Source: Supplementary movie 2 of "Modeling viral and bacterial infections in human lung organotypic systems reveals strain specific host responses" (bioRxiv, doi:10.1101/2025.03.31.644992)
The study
The authors expand human fetal distal lung epithelial cells as multipotent organoids, seed fragments on two-channel Emulate S1 microfluidic chips with sample-matched lung mesenchymal cells in the lower channel, differentiate them towards airway or alveolar epithelium, and use the alveolar chips to study bacterial and viral infection.

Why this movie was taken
It is part of the basic description of the airway chips, which are not infected here. The epithelium was grown in airway differentiation medium, with an air-liquid interface set up on day 7 of chip culture, and filmed live after 20 days of differentiation. It is a single view of the cell sheet in what looks like transmitted light; no fluorescent marker is mentioned, so colours and brightness do not report a molecule. The regularly spaced bright spots are not identified for this movie. The scale bar reads 200 pixel, with no micrometre value. No clock is printed and the frame interval is not given; many frames in the file are duplicates.

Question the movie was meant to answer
Is there any movement at the surface of the living airway epithelium, and if so, of what kind and where?

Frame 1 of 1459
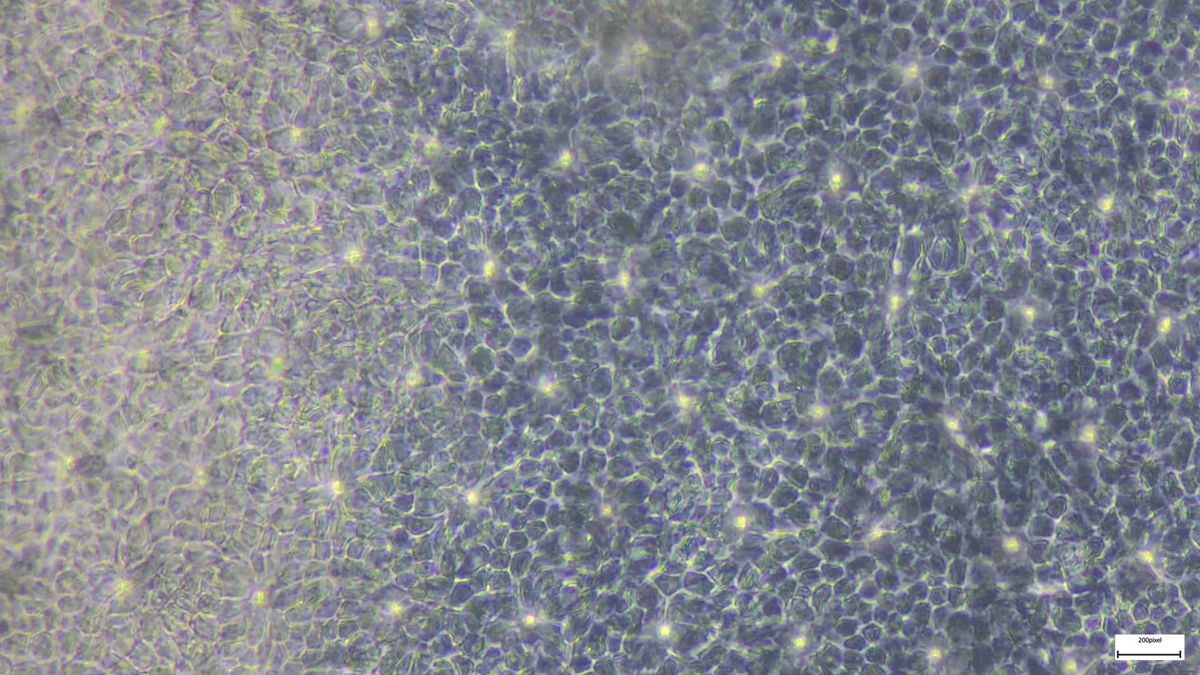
The airway epithelium forms a living barrier over the chip's membrane, with lung mesenchymal cells seeded in the channel below to supply signals and matrix. It descends from fetal distal-lung progenitors that airway medium should have steered towards basal, secretory and multiciliated fates, with air exposure from day 7 favouring an airway-like, polarised sheet. In mature airways, secretory cells release mucus and fluid, while each multiciliated cell carries hundreds of motile cilia. Dynein motors slide their microtubules using ATP, at around 10 beats per second on average in brushed human airway cells (PMC7545929, PMC8469815), and aligned beating moves mucus along. The movie asks whether any cells here have reached that working state, and whether activity is widespread or patchy.

At day 20 the cells are confluent: closely packed polygonal outlines meet at refractile borders with no obvious gaps, as expected of a junction-linked epithelium. Apparent cell size varies, and a few elongated or curved contours interrupt the mosaic, perhaps folds, overlapping cells or mesenchyme beneath. The regularly spaced bright spots are probably membrane pores, since cells would rarely adopt such a lattice. Cell types and individual cilia cannot be identified here, and a single frame cannot reveal beating; local, repeated flicker against stationary cell borders would be the evidence to seek.

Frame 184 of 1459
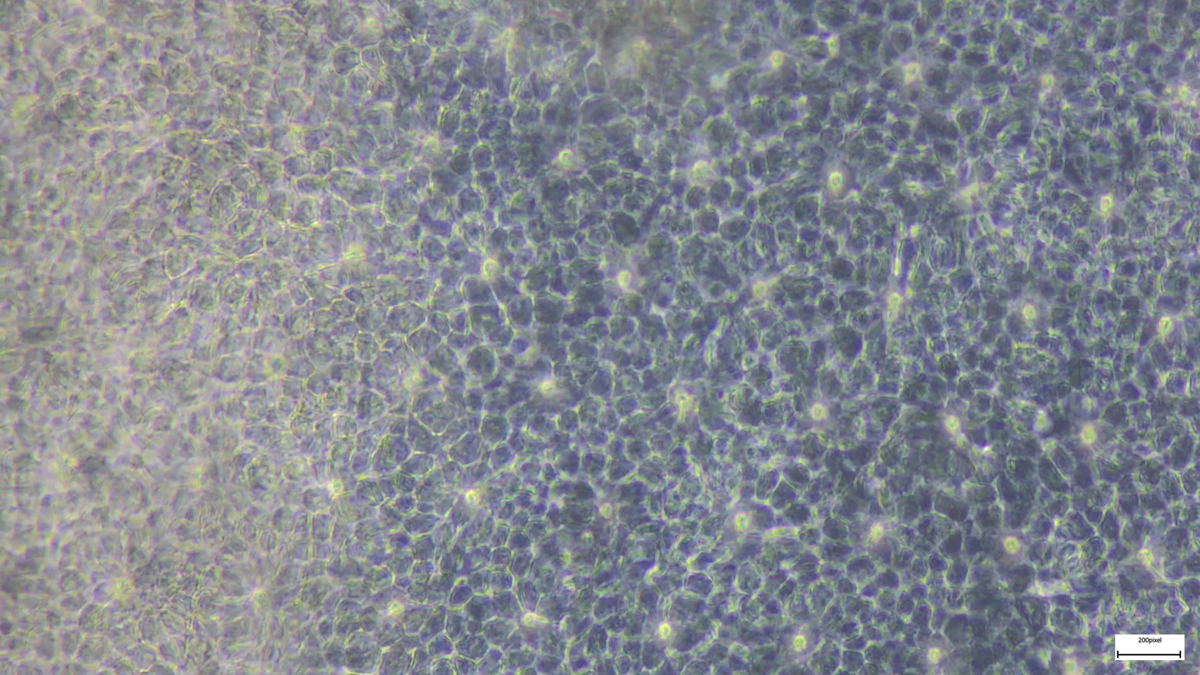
Scattered cells in the epithelium are already active: whenever the focus holds, about 40 patches flicker continually while the borders and pores around them stay still. Each patch is roughly part of a cell to a few cells across, and together they cover about 2% of the view. Rapid, confined flicker within a fixed sheet is what motile cilia beating on an anchored apex would give, so these are probably multiciliated cells, although individual cilia are not resolved. The activity is patchy: several strong clusters lie in the middle of the sheet, a string of smaller spots passes around the granular patch, and the palest region shows very little, perhaps partly because contrast is poorer there.

Otherwise the epithelium holds its arrangement, with no visible division, extrusion or gap opening.

The focus drifts back and forth, so the shared changes in outline and texture are not remodelling. Cell borders become clearer in places while the lattice spots soften into discs or rings and the lines radiating from them fade. The spots therefore probably lie at a different level from those borders, which supports the membrane-pore reading. The radiating lines may be basal cell edges or matrix strained around the pores, but this is a guess.

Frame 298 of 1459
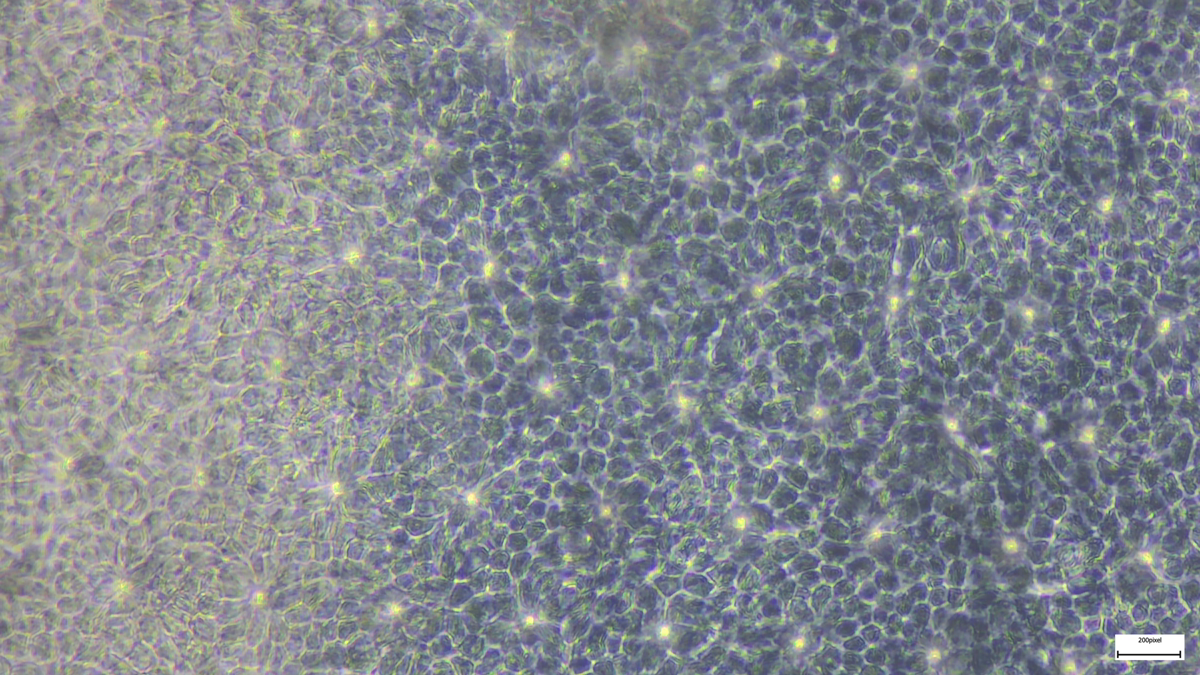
The same scattered cells go on flickering as the focus steadies, each in its own place, while most of their neighbours remain still. Patches that neither spread nor wander point to apparatus fixed to particular cells, as ciliary tufts are, and not to loose mucus or debris passing over the sheet. Some patches sit side by side in small clusters and others alone. No cell divides, leaves the sheet or opens a gap, so this local beating, as it probably is, goes on within a stable barrier.

As the lattice spots tighten into points, the fine lines converging on them sharpen too, so both probably lie at about the same, likely basal, level. Each spot is nearly equidistant from its neighbours in a hexagonal pattern, as pores are in these chip membranes. If the 40 µm spacing described for such chips applies (PMC6959988), many cells are roughly 9 µm across, plausible for a tightly packed epithelium, and the flickering patches range from about 3 to 12 µm. The lines may be basal cell edges anchored around pores, or mesenchymal processes; this view cannot separate them.

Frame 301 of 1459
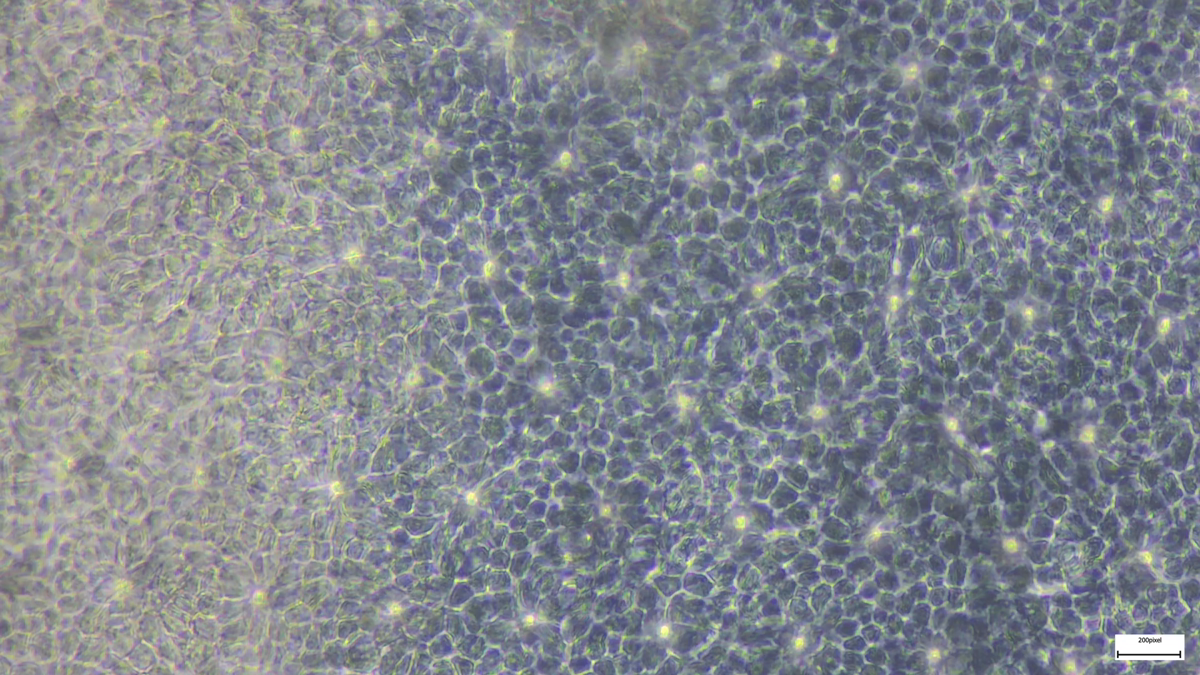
The epithelium shows no new behaviour over these three frames. The polygonal cells keep their borders, neighbours and positions around the probable pores, and the larger rounded cells among smaller ones are unchanged, so the sheet as a whole is neither flowing nor contracting.

Fine texture softens slightly across the whole sheet at once, borders included, so this shared change is better explained by image compression than by the cells. The patches seen flickering earlier change only a little more than the tissue around them. That fits beating that continues underneath, but the shared change is too large to show it cleanly here.

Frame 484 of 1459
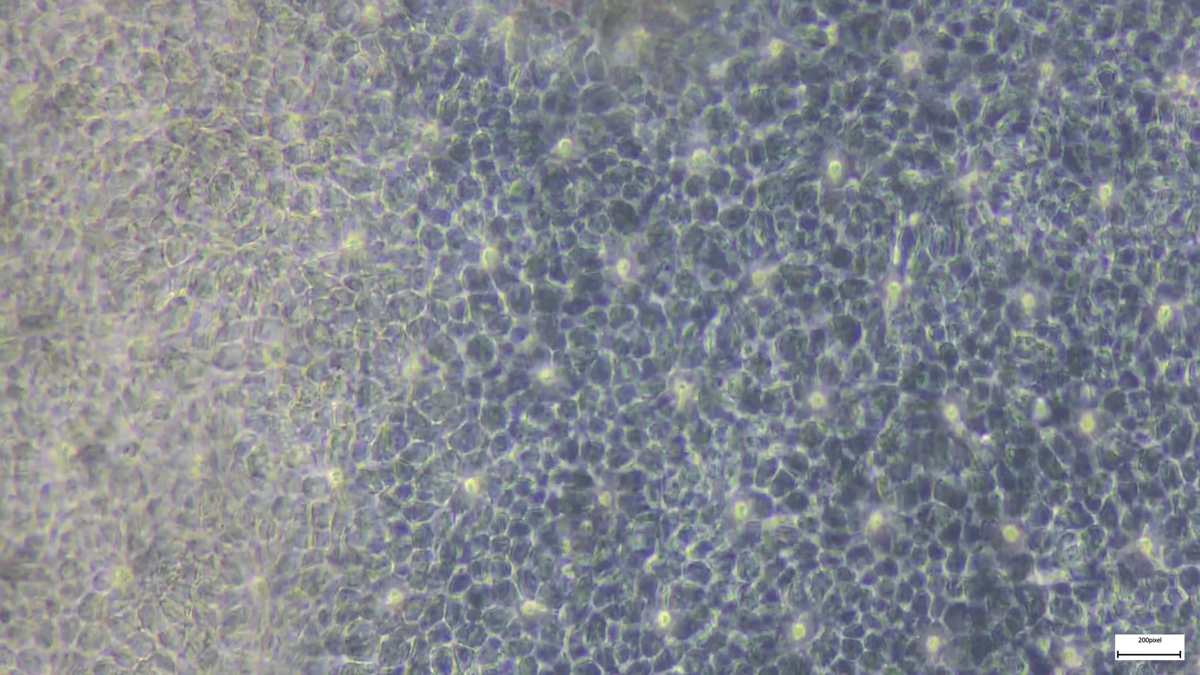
The flickering cells keep working for most of this interval, at the same places as before and against still borders, so the probable ciliary beating is sustained and not a brief burst. The tissue otherwise behaves as a settled sheet: cells keep the same neighbours, and none divides, leaves or opens a gap. Cells and the probable pores shift together late in the interval, by roughly a third to a half of a cell width, so the whole chip was displaced in view; migrating or contracting cells would instead slide relative to the pores.

The plane also moves away from the pores, which broaden into discs while the lines converging on them fade. Rounded cell outlines remain legible across much of the sheet, and on the paler side they replace some of that line-work. This strengthens the idea that cell bodies lie over a basal layer of pore-associated edges or processes. During the strong refocusing and displacement at the end, local flicker can no longer be told apart from the change everywhere else; that is a loss of evidence, not a sign that the cells stop.

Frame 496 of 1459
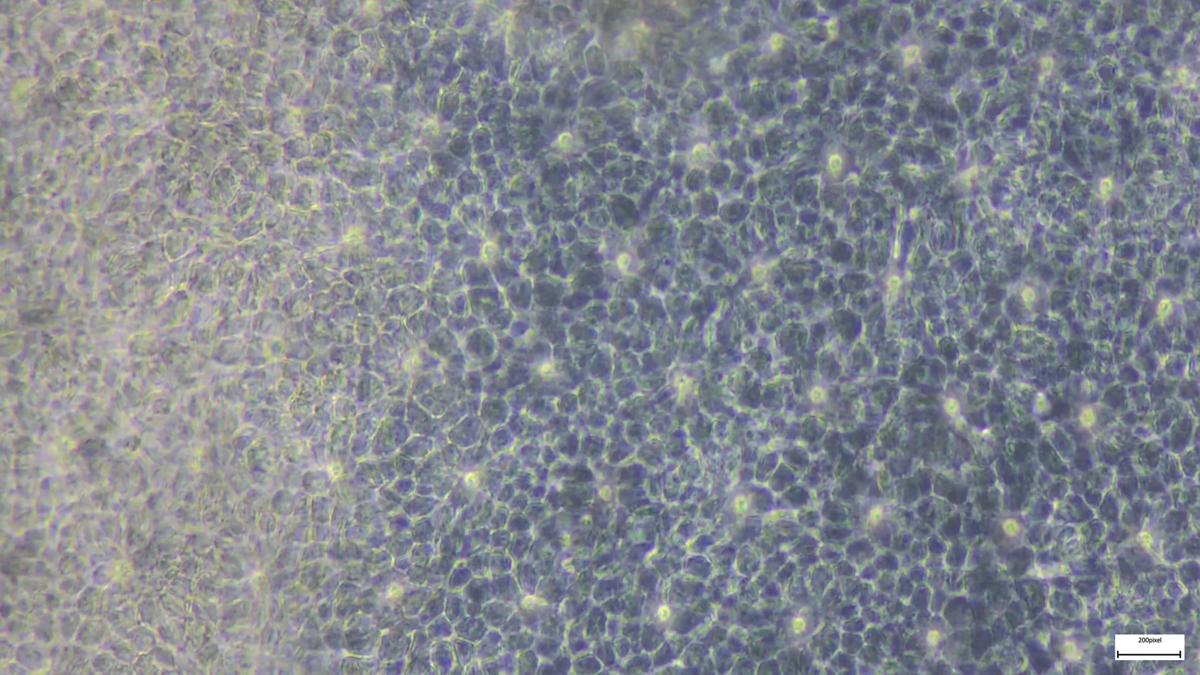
Once the chip comes to rest, the strongest of the flickering cells stand out again at their old places relative to the pores. Their activity therefore travelled with the sheet, as it should if cilia are anchored to particular cells. Cells and probable pores shift together once, early and by the same small amount, then stay put, so the sheet neither crawled nor contracted. Cell neighbours and borders are then almost unchanged, although residual whole-image change hides the weaker patches.

A short bright process running from one pore beside a broad granular patch keeps its length and direction. It might be a mesenchymal extension or a strand of matrix, but it shows no sign of growing or retracting. The patch, where small cell outlines are harder to follow, could be a large flattened cell, a fold or overlying secretion. Most of its area does not flicker, but the small active spots seen around it earlier suggest ciliated cells at its margin.

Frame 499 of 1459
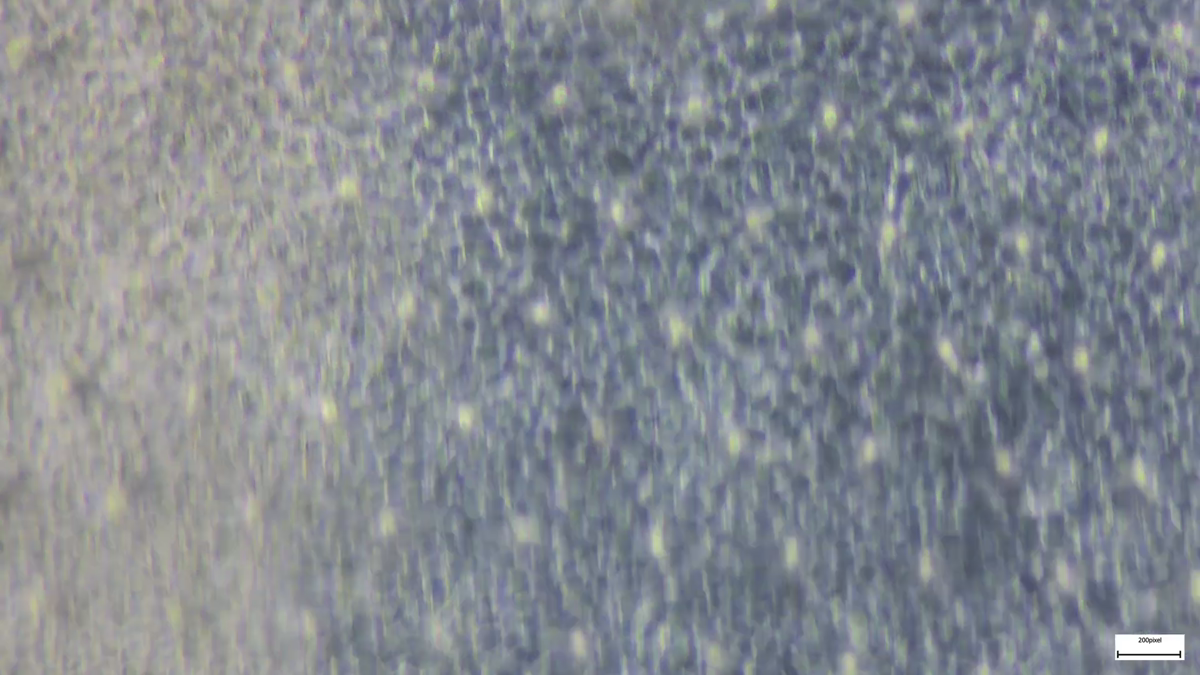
The epithelium is being carried along with its chip rather than moving itself. Cells, probable pores and the short process beside the granular patch all jump the same way within three frames, far faster than a confluent sheet could crawl, and the process keeps its place against its pore. The shift is larger at one end of the view than the other, which would mimic compression of the tissue. However, the pore lattice closes up too, so a camera reading the image row by row during the jolt explains it better than contraction.

The cells have not elongated or aligned: their borders and the pores are streaked along the direction of travel by motion blur, so this is neither planar polarity nor rows of cilia. Nothing visibly slides separately over the sheet, though blur could hide loose mucus. It would also mask ciliary flicker, so this interval cannot test for beating.

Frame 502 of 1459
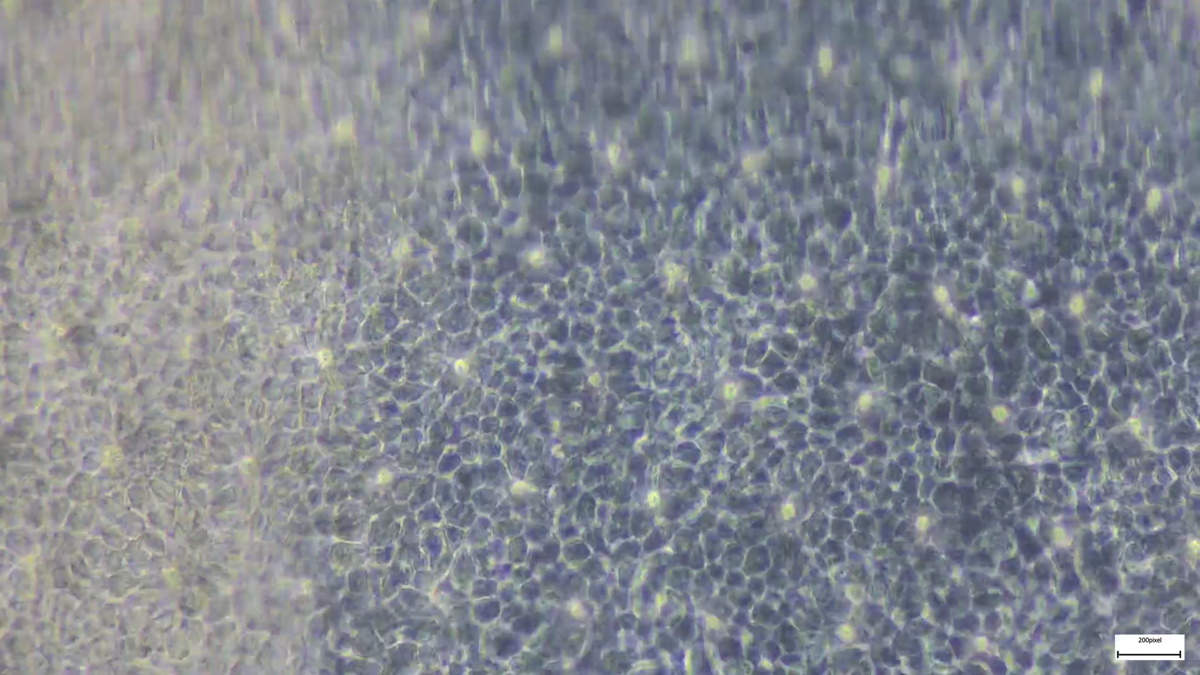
The epithelium comes through the jolt intact, with no tissue-level movement of its own. Where motion blur clears, the cells are again rounded to polygonal with crisp, continuous borders and no tears or gaps. Their streaked look three frames earlier was therefore not stretching or alignment, since a junction-bound sheet could hardly remodel and recover so fast. Cells and probable pores continue the same way together, and the pore lattice opens again slightly. The streaking survives only along one edge of the view, a sharp-to-blurred gradient that supports row-by-row camera readout as the chip slows, rather than two regions of differently shaped epithelium.

The sharper view shows a mosaic of small, tightly packed cells and some broader ones. Around the granular patch, several larger cell outlines can be followed, so at least part of it is probably a cluster of broad cells rather than one flattened cell. Size alone cannot identify their type. While the chip moves, ciliary flicker cannot be followed, so this interval says nothing about whether the jolt disturbed it.

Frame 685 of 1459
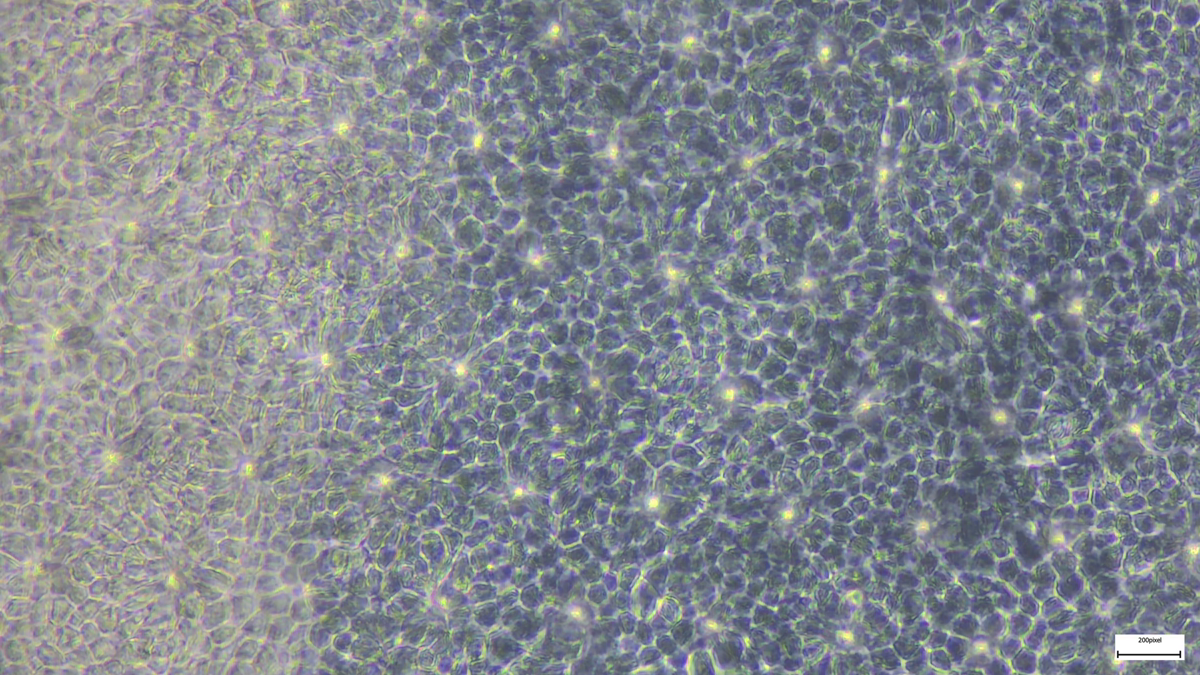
The beating cells come through the jolt working. Soon after the chip settles, the same patches flicker again at the same places among the pores, and further active patches appear in tissue the displacement has brought into view. A mechanical jolt of this size therefore did not visibly silence them. The pore lattice regains the last of its spacing early on, and the region that had been streaked resolves into the same rounded to polygonal, closely joined cells, confirming that neither stretch nor contraction had reshaped them. Neighbours then persist, with no division, extrusion or gap visible.

The later change is mainly refocusing: pores tighten into points and their converging lines return, as in earlier basal-looking views. The flicker weakens at that level, first hint that the moving structures lie above the pores. A group of broad cells beyond the granular patch gains crisp borders without changing place. The process beside the patch now continues as a faint curved strand, so its earlier short length was probably only the part in focus; this is not evidence of growth.

One rounded area near a pore contains fine, wavy striations. It could be a wrinkled cell or mucus, and since it shows no flicker comparable to the active cells, it is unlikely to be a beating ciliary surface.

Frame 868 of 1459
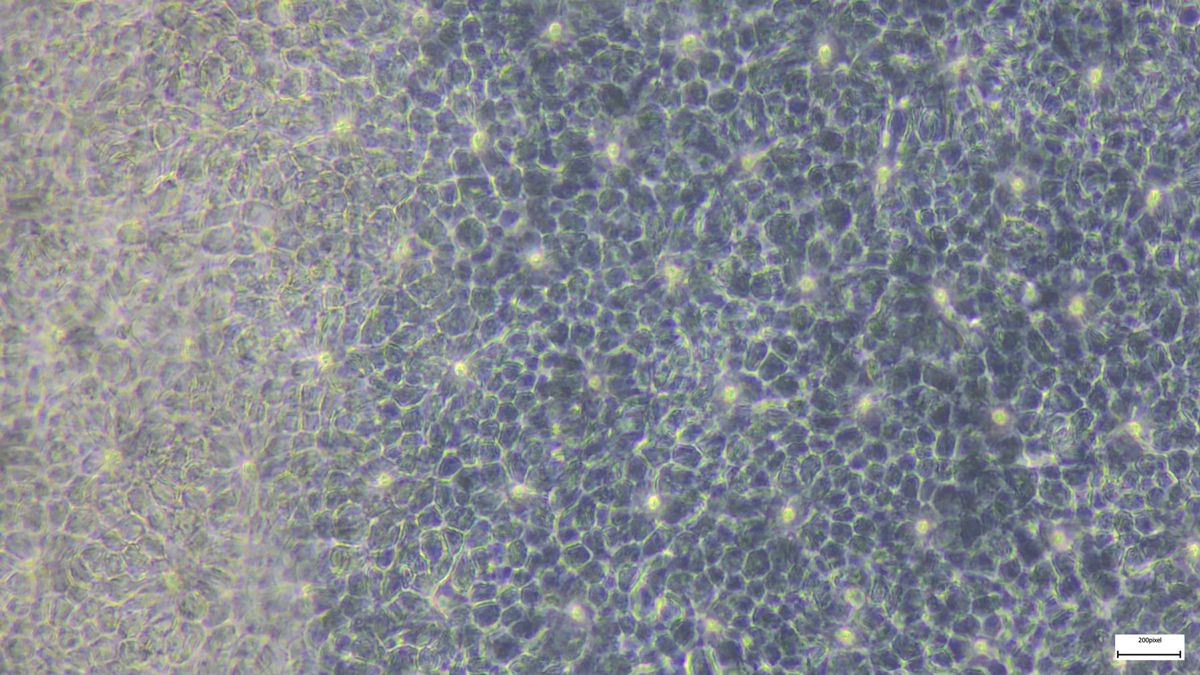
The scattered active cells keep flickering, most clearly once the focus settles late in the interval, when the closed mosaic is sharp and the surrounding borders barely move. All the main patches seen before the jolt are still at work, with none clearly lost. The string of small spots around the granular patch is among them, so part of that area probably carries cilia. Even so, most cells in view, including the striated area, remain still.

Refocusing also reveals depth. The focus leaves the pore level, returns, then leaves again and stays. Tangled line-work between the paler and darker areas gives way to closed, polygonal cell outlines, reappears on the return, and gives way once more. Such reversibility rules out remodelling: two arrangements coexist, probably a rounded, junction-linked cell mosaic over basal edges, matrix or mesenchymal processes.

One large round cell becomes sharply outlined among smaller neighbours without moving, so it did not newly swell. Nearby, a strand from a pore sharpens while other converging lines fade. Not all pore-associated lines are therefore confined to the pore level, as earlier suggested; some may be cell borders or processes rising into the mosaic.

